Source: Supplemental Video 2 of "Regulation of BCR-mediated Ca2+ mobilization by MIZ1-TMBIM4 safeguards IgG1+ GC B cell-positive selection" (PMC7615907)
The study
The authors ask which transcription factors IgG1+ germinal centre B cells depend on, using a CRISPR screen and mice, and test the role of one of them, Miz1. They compare control B cells (eYFP) with B cells lacking the Miz1 POZ domain (MIZ1 KO).

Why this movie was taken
It is part of a live-imaging test of cytosolic calcium after B cell receptor stimulation. The cells are in vitro germinal centre-like (iGB) mouse B cells, grown from naive B cells and loaded with the calcium dye Fura-2. Anti-Ig antibody is added during the recording. A single panel shows a ratiometric image made in ImageJ: the colour bar (0 to 5, dark blue through purple and orange to yellow-white) gives bound/free calcium dye ratio, higher meaning more cytosolic calcium. Scale bar 10 µm. 498 frames; no clock in the frames shown. The related figure's stills run from 00:00 (before stimulation) to 08:20, with the first post-stimulation still at 01:32; the frame interval is not stated. Unsure: the genotype, as the file is not labelled and a third video exists, possibly the other genotype.

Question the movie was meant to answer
Does cytosolic calcium in these cells change after anti-Ig is added, and if so when, in which cells and for how long?

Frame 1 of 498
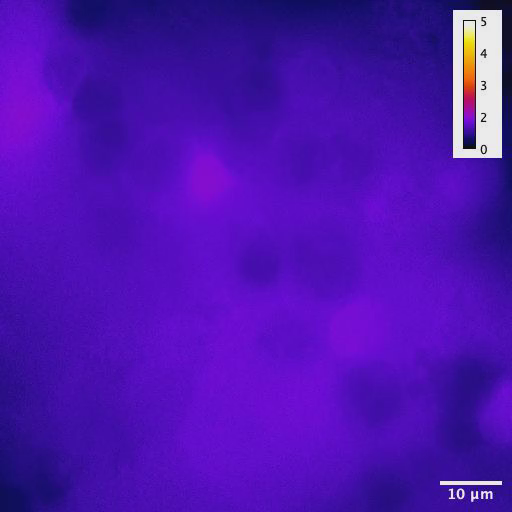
These are mouse B cells grown into a germinal centre-like state, each carrying surface immunoglobulin as the antigen-binding part of its B cell receptor. At rest, a B cell keeps cytosolic calcium low by pumping it into the endoplasmic reticulum and out across the plasma membrane. From other work, anti-Ig crosslinks the receptors, and Lyn and Syk then act through BLNK and Btk to activate PLCγ2. The IP3 it makes opens the ER store, and the emptied store triggers STIM proteins to open Orai channels, so a fast release peak is followed by slower entry from outside. Germinal centre B cells were long thought to signal weakly through this route, but purified ones can flux calcium as well as naive cells do (PMC10615893). How strongly and how uniformly these cells respond is therefore an open question, as is any effect of Miz1, since the genotype here is unknown.

The population looks to be at rest, presumably before anti-Ig. Fura-2 reports ratios of roughly 1 to 1.5 nearly everywhere, and no cell stands out with a high signal. Several rounded cells, about 6–10 µm across, sit slightly below their surroundings, while three areas (at the field edge beyond the left pair, left of centre and lower right) read about 1.7–1.8, perhaps from higher resting calcium or uneven dye loading. Blurred light between cells also carries a ratio, and the printed scale is rounded (2 is as far from 0 as from 3), so values are approximate and small differences are not reliable.

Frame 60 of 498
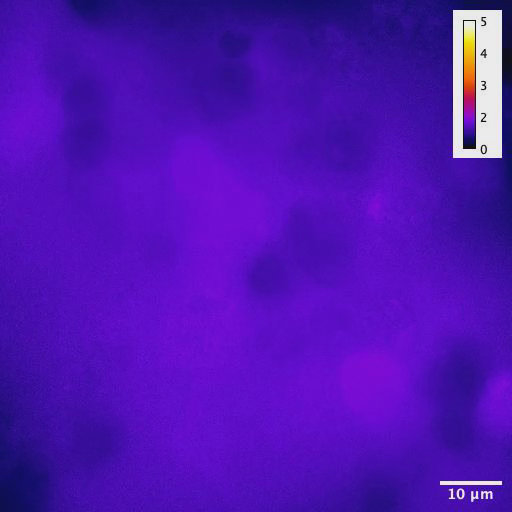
Individual cells are firing small, unsynchronised calcium transients, while the population stays at rest with ratios of about 1–1.5. In the lower right, one rounded cell about 10 µm across starts below its surroundings, then jumps from about 1.3 to 2.1 between frames 18 and 25. It decays to about 1.4 by frame 51 and is climbing again, to about 1.7, at frame 60. The raised cell left of centre pulses at frames 1, 9 and 20, near 1.8–1.9 each time, before settling near 1.6. The lower-right cell's upper neighbour fades gradually from about 1.7 to 1.4, as does the raised cell at the field edge. Repeated rises make uneven dye loading, suggested earlier, a poor explanation for these cells.

A fast rise with a slower decay probably reflects brief calcium release or entry, with SERCA and plasma-membrane pumps then restoring the low level. Tonic receptor signalling could drive it, but a cell shifting in focus could also contribute. Crosslinking many receptors at once should raise many cells together, and that is not seen. If the 498 frames span about 8 minutes, this is roughly the first minute, so anti-Ig has probably not yet acted.

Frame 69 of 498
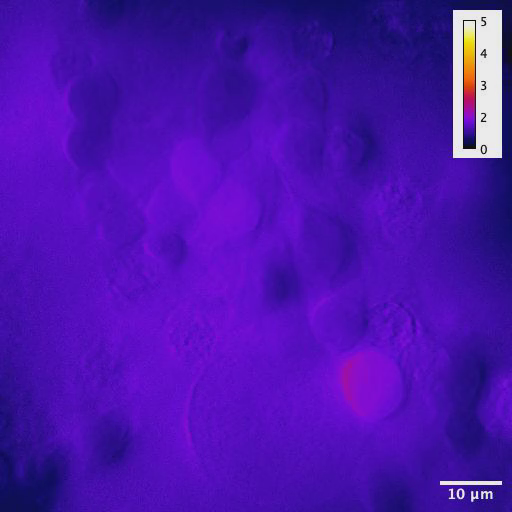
The B cells still hold calcium near rest, with most ratios at about 1–1.5, but they have probably just been disturbed by the addition of anti-Ig. The lower-right cell is the exception: its second transient climbs from about 1.7 to 1.85 and levels off by frame 66, before any disturbance, so it continues the cell's own fluctuation rather than a receptor-triggered response.

From frame 67, outlines and granular texture appear abruptly across many cells. Their raised rims face upward at first and then left by frame 69, with low rims opposite, as expected if cells move or refocus between the two Fura-2 exposures. The lower-right cell's crescent, near 2.1, is therefore not good evidence of local calcium entry.

If the frames are about one second apart, this precedes the 01:32 post-stimulation still. Receptor crosslinking, Syk and PLCγ2 activation and IP3 production would take seconds to tens of seconds, so the absence of a shared rise does not yet mean the cells are unresponsive.

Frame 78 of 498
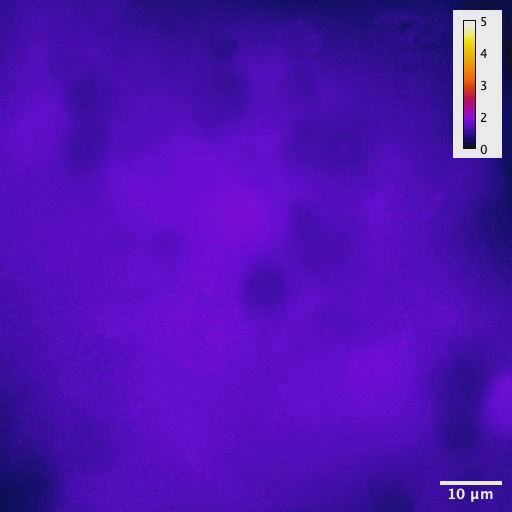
The B cells still show no shared calcium rise: ratios stay at about 1–1.6, and the lower cells, such as the small one near the centre, remain below their surroundings. If receptors are already being crosslinked, not enough IP3-driven release or Orai entry has yet built up to be detected.

The lower-right cell's crescent is gone by frame 71, which supports the earlier view that it was not local calcium entry. The cell itself falls from about 1.8 to 1.55 by frame 78, almost merging with its surroundings. Its first transient took a similar time to decay, so its pumps are probably clearing a second spontaneous one. Cell edges and texture are back to what they were before the disturbance by frame 71, so the sharp outlines came from brief motion, and no lasting loss of focus is needed to explain the fade. The two raised cells left of centre blend into one patch for the same reason. The field is nevertheless blurred throughout, so a strong population-wide response should show, whereas a weak or single-cell one could be missed.

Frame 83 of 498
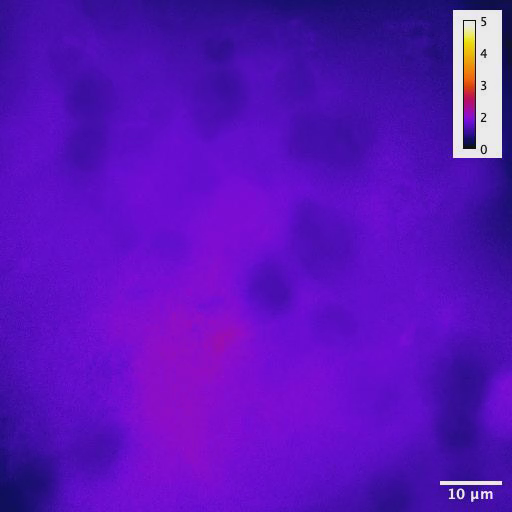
A group of B cells below and left of centre is probably starting to respond to anti-Ig, the first calcium rise here that is wider than a single cell. Ratios barely change up to frame 80, then a small spot beside the low central cell begins to stand out at about frames 81–82. By frame 83 it reaches about 2.1, from about 1.6 before, within a patch of about 1.8–2 that spans roughly 20 by 30 µm, so more than one cell probably contributes.

The rise accelerates over these few frames, as expected if PLCγ2 is making enough IP3 for calcium released from the ER to promote further release. At about one second per frame, it begins some 14 seconds after the disturbance at frame 67, a plausible delay for receptor signalling. The central cell and the upper cells remain low, so the response is uneven, perhaps because antibody arrives unevenly or cells differ in receptor signalling. Blur hides which cells are rising, and a continuing focus shift could contribute, so a sustained or spreading increase would be stronger evidence.

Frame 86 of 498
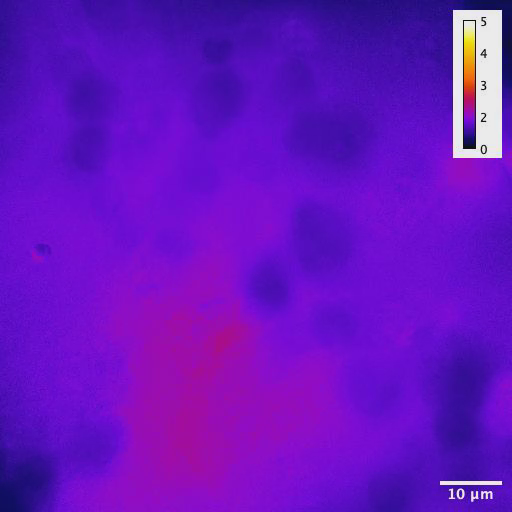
The calcium rise is building and recruiting more cells, as expected if anti-Ig is switching on receptors cell by cell. The patch below and left of centre climbs in every frame, from about 1.9 to roughly 2.1–2.2, and its brightest spot reaches about 2.3. It also broadens to some 30 by 40 µm, taking in the area below the central cell. A second, separate area near the right edge, beneath the scale, rises from about 1.1 to 2 by frame 86. Its distance from the first makes independent activation more likely than a signal passed between neighbours, and a steady rise in fixed places weakens the focus-shift explanation.

ER release is probably leading, with Orai entry perhaps joining as stores empty, but the ratio cannot separate them. The central cell, the upper cells and the dark pair at lower right stay low. They may be slower, weakly signalling or poorly reporting cells; the blur, which mixes light from different depths, hides how many cells are responding.

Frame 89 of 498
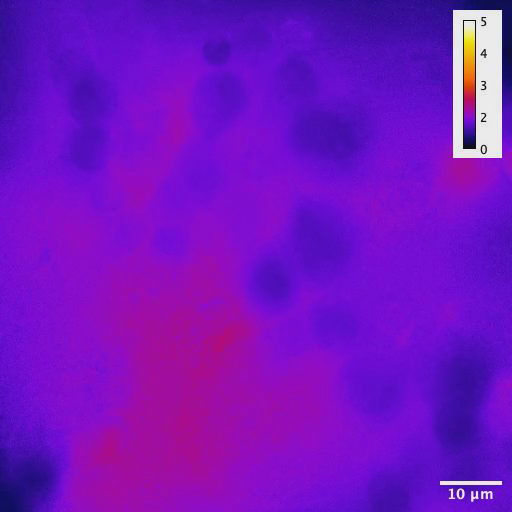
A previously quiet B cell now appears to switch on, giving the clearest sign yet of a single-cell response to anti-Ig. At the lower left, a rounded cell about 8 µm wide sits below its surroundings at frame 86, at about 1.5. It jumps to about 1.9 at frame 87 and holds near 2–2.1 by frames 88–89. At about one second per frame, such a jump fits IP3 crossing the threshold for regenerative ER release. It also means that a low ratio at rest need not mark an unresponsive or poorly reporting cell, though a neighbour rising above or below it could look similar.

Recruitment is spreading too: a band left of the upper-middle cell reaches about 2.1, and the right-edge area about 2.2. The original patch gains only slightly, so its rise may be slowing. Different start times suggest uneven antibody arrival or receptor signalling strength. The central cell, most upper cells and the lower-right pair remain low; some edges look sharper, so refocusing may contribute to their contrast.

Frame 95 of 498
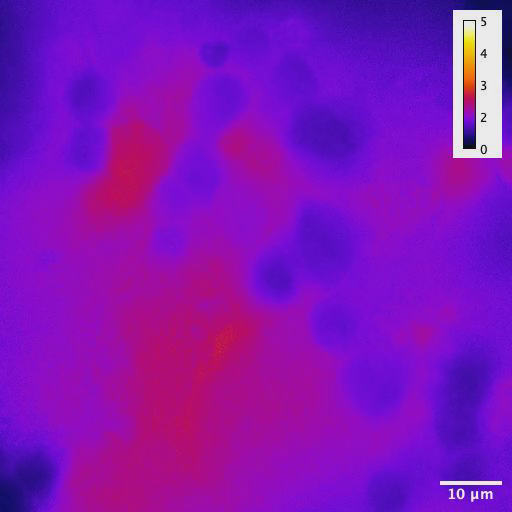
More B cells are joining the calcium response, and one group switches on abruptly, as expected if IP3 crosses the threshold for regenerative ER release. Between the left pair and the upper-middle cells, the ratio creeps up to about 2.3 through frame 93, then jumps to about 2.5 at frame 94 and holds. This area spans roughly 8 by 12 µm, so it may be one large cell or two overlapping ones. On the other side of the upper-middle cells, another area jumps from about 1.7 to 2.15 between frames 89 and 91, pauses, and then edges up to about 2.25.

The original patch also climbs, its brightest spot reaching about 2.6, so it was not slowing as I suggested. The lower-left spot, however, has blended into a broad raised band, weakening its reading as a single-cell response.

At about one second per frame, this is close to the 01:32 still. The rounded low cells change little and stand out mainly because their surroundings rise; the responders so far probably lie between or beneath them. Slow signalling, weak receptors or poor dye reporting could explain their silence.

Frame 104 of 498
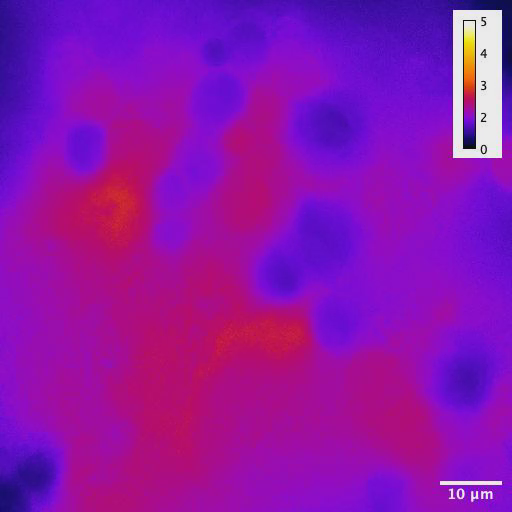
Rounded B cells that had stayed low are now switching on one by one, the clearest single-cell responses to anti-Ig so far. The 10 µm cell below and right of the central pair, the same cell that fluctuated before the addition, is low at frame 95 (about 1.6) and reaches about 2.4 within its own outline at frame 99. Its neighbour toward the scale bar jumps slightly earlier, at frames 96–97. The upper cell of the left pair, the lower cell of the lower-right pair and one upper cell each rise past 2 between frames 99 and 101. Two further areas, above and below the central pair, also jump at frames 97–99, to about 2.55 and 2.7. This revises my reading that such cells change little and responders lie elsewhere.

At about one second per frame, such jumps suggest IP3 crossing the threshold for regenerative ER release. The 10 µm cell then eases to about 2.3 by frame 104, and the area above the central pair also peaks and falls, probably as pumps remove calcium while Orai entry sustains a plateau. A focus on the left climbs to about 2.7. Direct neighbours, including the central pair, stay low, so timing is cell-specific.

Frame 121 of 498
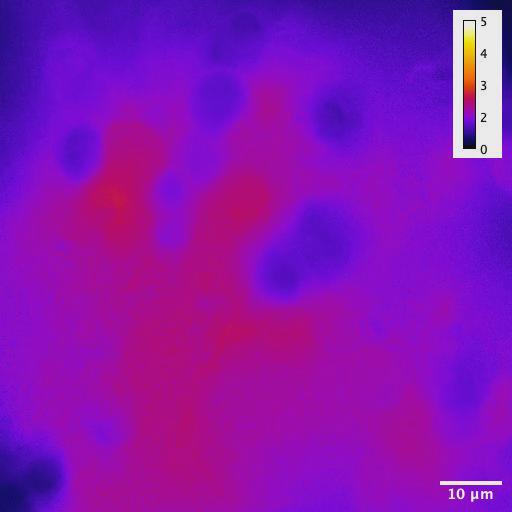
The strongest responders are passing their calcium peaks, probably because SERCA and plasma-membrane pumps now outpace ER release. The patch beneath the central pair holds near 2.65 to frame 108, then slides to about 2.4 by frame 121. The left focus stays near 2.7 until about frame 115 before falling to around 2.6, so cells decline on separate schedules, as they started. The 10 µm cell that switched on at frame 99 eases further, to about 2.1. Most of the responding area remains well above its earlier 1–1.5, consistent with Orai entry sustaining a plateau, though bleaching or dye leakage could contribute to the decline.

Recruitment has not stopped. The low cell just below and right of the central pair stays near 1.6 until frame 115, then climbs steeply to about 2.2 at frame 121 and is still rising, which looks like another single cell switching on, some 20 seconds after its neighbours at about one second per frame. The upper cell of the lower-right pair climbs more gradually, from about 1.2 to 1.55, so it may be a weaker responder or a cell moving out of focus. The central pair remains low.

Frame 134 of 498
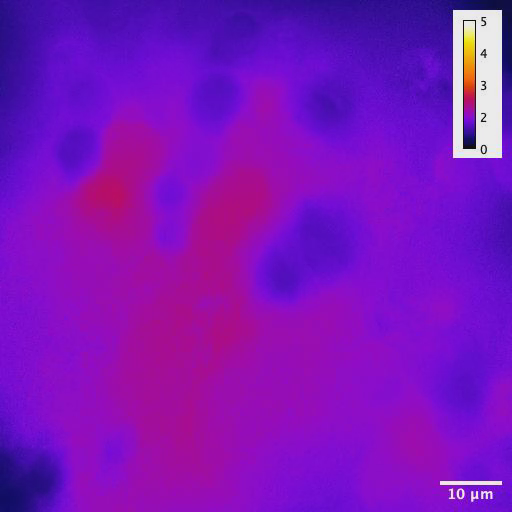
The responding B cells are settling from their peaks toward a lower plateau, as expected if ER release is fading and pumps are clearing calcium faster than it enters. The patch beneath the central pair slips from about 2.4 to 2.3, and the left focus shrinks to a spot near 2.5. Much of the middle still reads above its starting level some 50 seconds after the first rise, if frames are about a second apart, which fits continued Orai entry. Because the decline is so widespread, shared out-of-focus light or dye changes may contribute.

The late cell just below and right of the central pair completes its rise: it stands out as a spot about 6 µm wide, peaks near 2.4 at frame 123, loses its contrast by about frame 127 and reads about 2.1 at frame 134. A jump in a few frames followed by a slower fall is the course its neighbours took earlier, so it is probably a late ER release, although a focus change could add to it.

The upper cell of the lower-right pair peaks near 1.6 at frame 123 and slips to about 1.45, so its weak rise was not sustained. The central pair remains low.

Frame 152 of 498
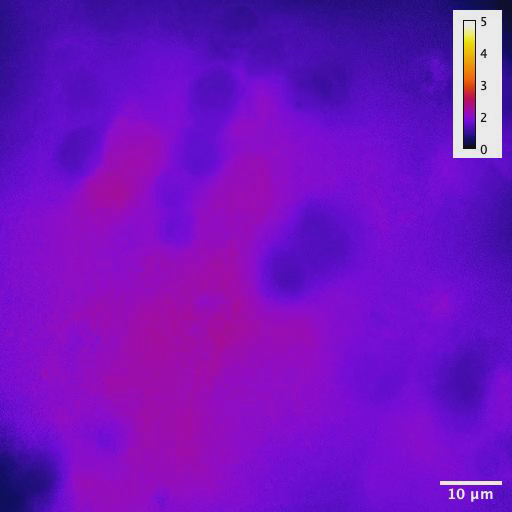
The B cells are slowly bringing calcium down toward resting levels, probably as SERCA and plasma-membrane pumps outpace a waning influx. The left focus falls from about 2.5 to 2.2 and the raised area left of the central pair from about 2.35 to 2.1, without new peaks. Much of the right side is back near 1.5–1.7, while the lower middle holds about 2.1–2.2 some 70 seconds after the first rise, at about one second per frame. The plateau therefore differs between cell groups, perhaps because Orai entry lasts longer in some, though a shared dye or background decline could add to the fall.

One cell about 7 µm wide, between the upper-middle cell and the small stacked pair, emerges gradually from its surroundings as a low cell, near 1.5. Another low area appears beside the upper cell of the lower-right pair: this is the position of the 10 µm cell that switched on at frame 99, now down to about 1.6. Both may be completing a transient response, but cells settling into focus would look similar. The central pair stays low.

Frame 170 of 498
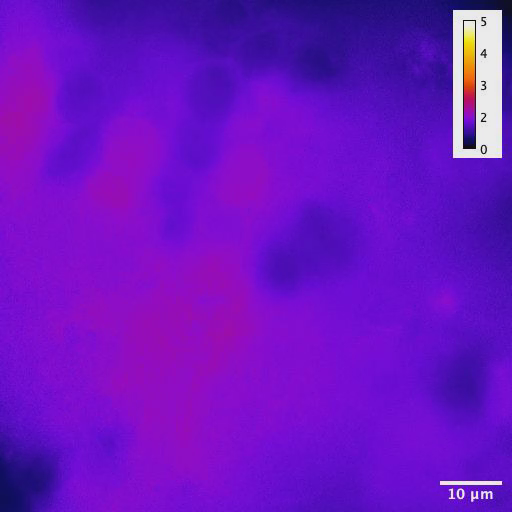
A late group of B cells is probably switching on while the earlier responders keep returning toward rest. Beyond the left pair, at the edge of the field, the ratio is about 1.1 at frame 152, about 1.5 by frame 161 and about 2.1 by frames 167–170. The area spans at least 8 by 25 µm, so it may include more than one cell. At about one second per frame, this is some 90–100 seconds after the disturbance, which could mean late antibody arrival or slow IP3 build-up. But the same place already read about 1.75 at the start of the recording, before anti-Ig, so a spontaneous rise or a bright cell drifting back into view is also possible. The left pair beside it stays low, so the rise remains local.

Elsewhere, the raised areas left of the central pair and in the lower middle fade to about 2–2.1, consistent with pumping outpacing reduced Orai entry. A rise during this decline argues against dye loss or bleaching dominating everywhere. The low area I assigned to the 10 µm cell has blended into its falling surroundings, so its recovery cannot be followed reliably.

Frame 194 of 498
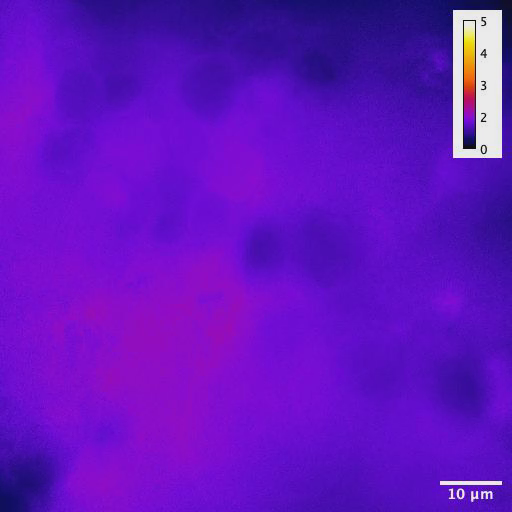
The late responders beyond the left pair are already losing calcium: their ratio slips from about 2.1 at frame 170 to about 1.8 by frame 194, probably as pumps clear a brief release with little sustained Orai entry. The cells right of that pair also fade, from about 2.1 to 1.75. The lower middle still holds near 1.9–2 about 110 seconds after the first rise, if frames are a second apart, so plateau length continues to differ between groups.

The smaller cell of the central pair, still low, moves steadily some 5 µm, swinging from below its larger neighbour to beside it and opening a slight gap. The neighbour and the upper cell of the lower-right pair barely shift, so whole-field drift is unlikely; it is probably crawling or rolling on a loose contact. In T cells, raised calcium goes with slowing and pauses (PMC5747518), so movement with low calcium would be consistent, though not proof.

New low cells appear beside the upper left-pair cell and the upper cell of the lower-right pair. They may be recovered responders, or cells entering focus as the surrounding signal falls.

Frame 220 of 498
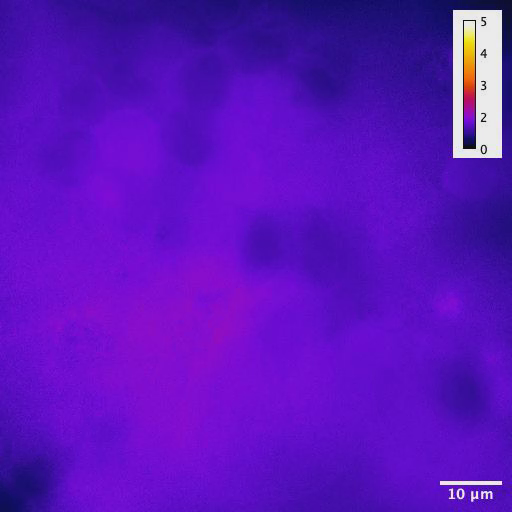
The B cells are drifting back toward resting calcium, with pumps probably slightly outpacing the remaining Orai entry. The lower-middle group eases from about 2 to 1.9, and the raised area between the upper-middle cell and the central pair fades from about 1.8 to 1.65. The late responders at the field edge drop to about 1.3 without a plateau, supporting the idea that their rise was brief. The wider decline is slower than the fall from the peak, as expected when ER release is over and influx and pumping are nearly balanced. About 140 seconds after the first rise, at roughly one second per frame, no new group switches on.

A low cell appears just below the upper-middle cell by frame 203 and stays, while the low neighbour of the lower-right pair blends away. With surrounding ratios changing so little, both more likely reflect cells moving or changing focus than calcium events. The smaller central cell stops moving by about frame 200 while its ratio stays low, so its movement does not simply track calcium.

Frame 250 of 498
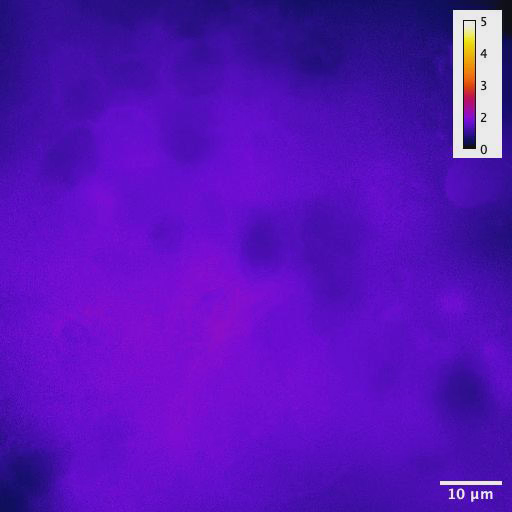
Most of the B cells are now back near their resting range, with pumps slightly outpacing whatever Orai entry remains. The lower-middle group eases to about 1.75–1.85, still the highest area some 170 seconds after the first rise, at about one second per frame, and still above its value of about 1.5 before anti-Ig. The cells near the top slip to roughly 1.2 and the late responders at the field edge to about 0.95. The decline is gradual, with no new group switching on, so ER release probably contributes little now. Because it is so widespread, bleaching or shared background could account for part of it.

The low cell to the right of the left pair blends into its surroundings around frames 230–240, then reappears by frames 245–250. Its ratio never rises above theirs, and a nearby raised patch shifts and returns at the same time, so movement or a focus change is likelier than renewed signalling. The central pair and the upper cell of the lower-right pair stay low, with no detectable late response.

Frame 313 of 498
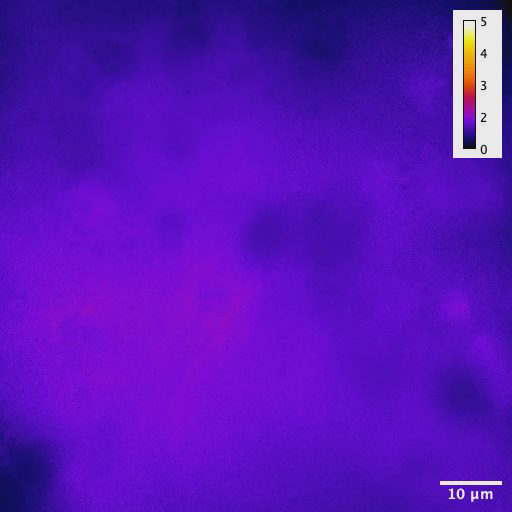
The B cells have largely reached a steady state, with calcium entry and pumping now close to balanced. The lower-middle group stays near 1.75 from frame 250 to 313, so its decline has stalled roughly 230 seconds after the first rise, at about one second per frame. That is still above the 1.5 it read before anti-Ig, so a small persistent Orai current could be holding it there. The halt also makes steady bleaching a less likely cause of the earlier fall.

The local changes are small. At the left of the responding area, one group stops falling and edges up, from about 1.6 to 1.7 after frame 280. A spot above the lower-right pair strengthens gradually from about 1.55 to 1.65; it is only about 5 µm wide, so it may be part of a cell with a weak late rise, or a cell coming into focus, and it has no sharp release peak. The low cells at upper left lose their outlines by about frame 292 without rising above their surroundings, as does the faintly raised cell beneath the scale, so movement or defocus is likelier than signalling. The central pair and the upper cell of the lower-right pair remain low.

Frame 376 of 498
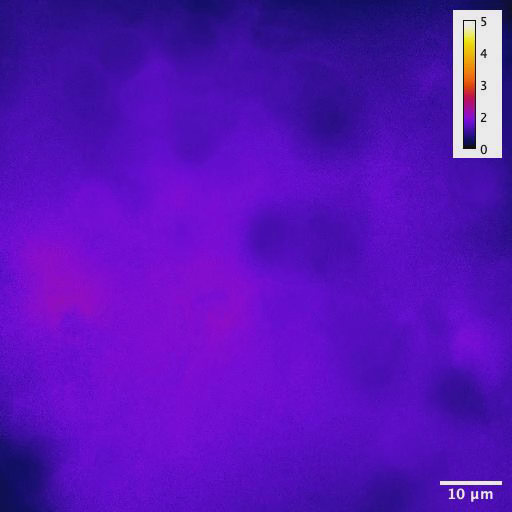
One group of B cells, at the left of the responding area, shows a modest second calcium rise while the rest of the population stays near its plateau. Its ratio climbs from about 1.7 at frame 313 to about 2 by frames 355–365, then holds, over an area of roughly 12 by 13 µm that could include more than one cell. At about one second per frame, this gradual build-up suggests renewed Orai entry or weak repeated IP3-driven release, although cells drifting into focus could contribute. My steady-state reading therefore does not apply to every group.

A low-calcium cell near the top travels about 9 µm toward the central pair, some two-thirds of it after frame 345, as its outline becomes compact. Its neighbours barely shift, so it is probably crawling, consistent with the link between low calcium and movement.

The spot above the lower-right pair fades as a lower neighbour broadens, weakening the case for a late response there. The central pair remains low.

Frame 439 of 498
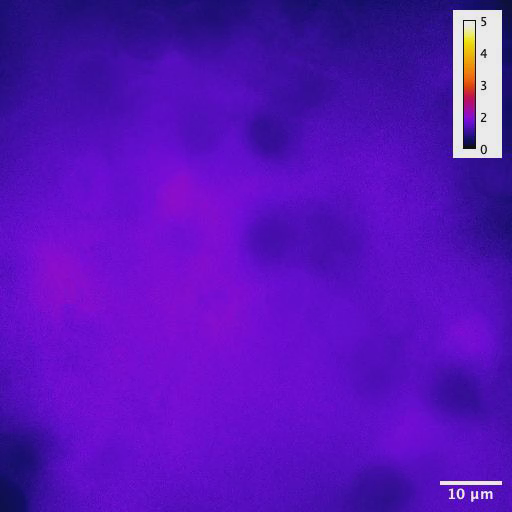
A second small group of B cells, between the upper-left cells and the central pair, now shows a late, weak calcium rise. Its ratio climbs from about 1.7 at frame 376 to about 1.9 by frames 407–418 and then holds, in a spot only some 6 µm wide, so a single cell is possible. At about one second per frame, a rise this slow fits modest Orai entry or low, repeated IP3-driven release better than a full store discharge, though a cell drifting into focus would look similar. The left group eases from about 2 to 1.85 over the same period, so the two are not rising together.

The low-calcium cell near the top keeps travelling, about 10 µm mostly sideways until it sits above the central pair. That is roughly 10 µm per minute on the assumed timing, a plausible crawling speed for a B cell, and it shows no calcium rise of its own on the way. The central pair and the upper cell of the lower-right pair also stay low. The original spot above that pair has gone, while its lower neighbour stays near 1.6.

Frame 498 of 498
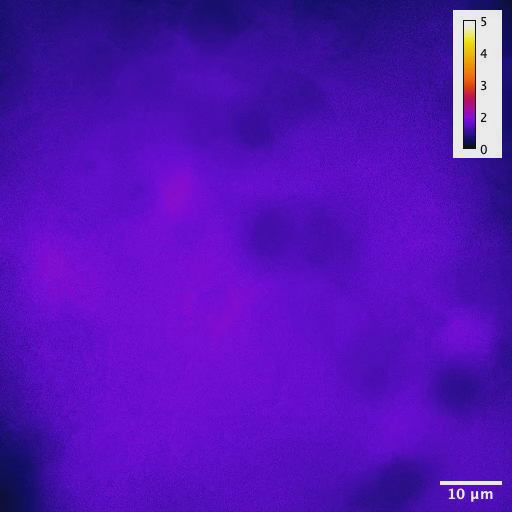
The B cells end the recording near their resting range, with calcium entry and pumping close to balanced. The late rise in the left group is reversing: its ratio slips from about 1.85 to 1.7, probably as weak Orai entry or IP3-driven release subsides. The small group between the upper-left cells and the central pair still holds near 1.85, so these late signals last for different times.

The travelling low-calcium cell has nearly stopped, shifting only 2–3 µm. It blurs slightly but never rises above its surroundings, so a calcium rise does not explain the pause. The central pair and the upper cell of the lower-right pair stay low.

Overall, calcium rises patchily from about frame 81, peaks at about 2.7 in the strongest areas around frames 99–115, has fallen halfway back by about frame 160 and mostly subsides by frame 250, at about one second per frame. Silent cells may have weak receptor signalling or report poorly through the blur. Without the genotype, this says nothing about Miz1.

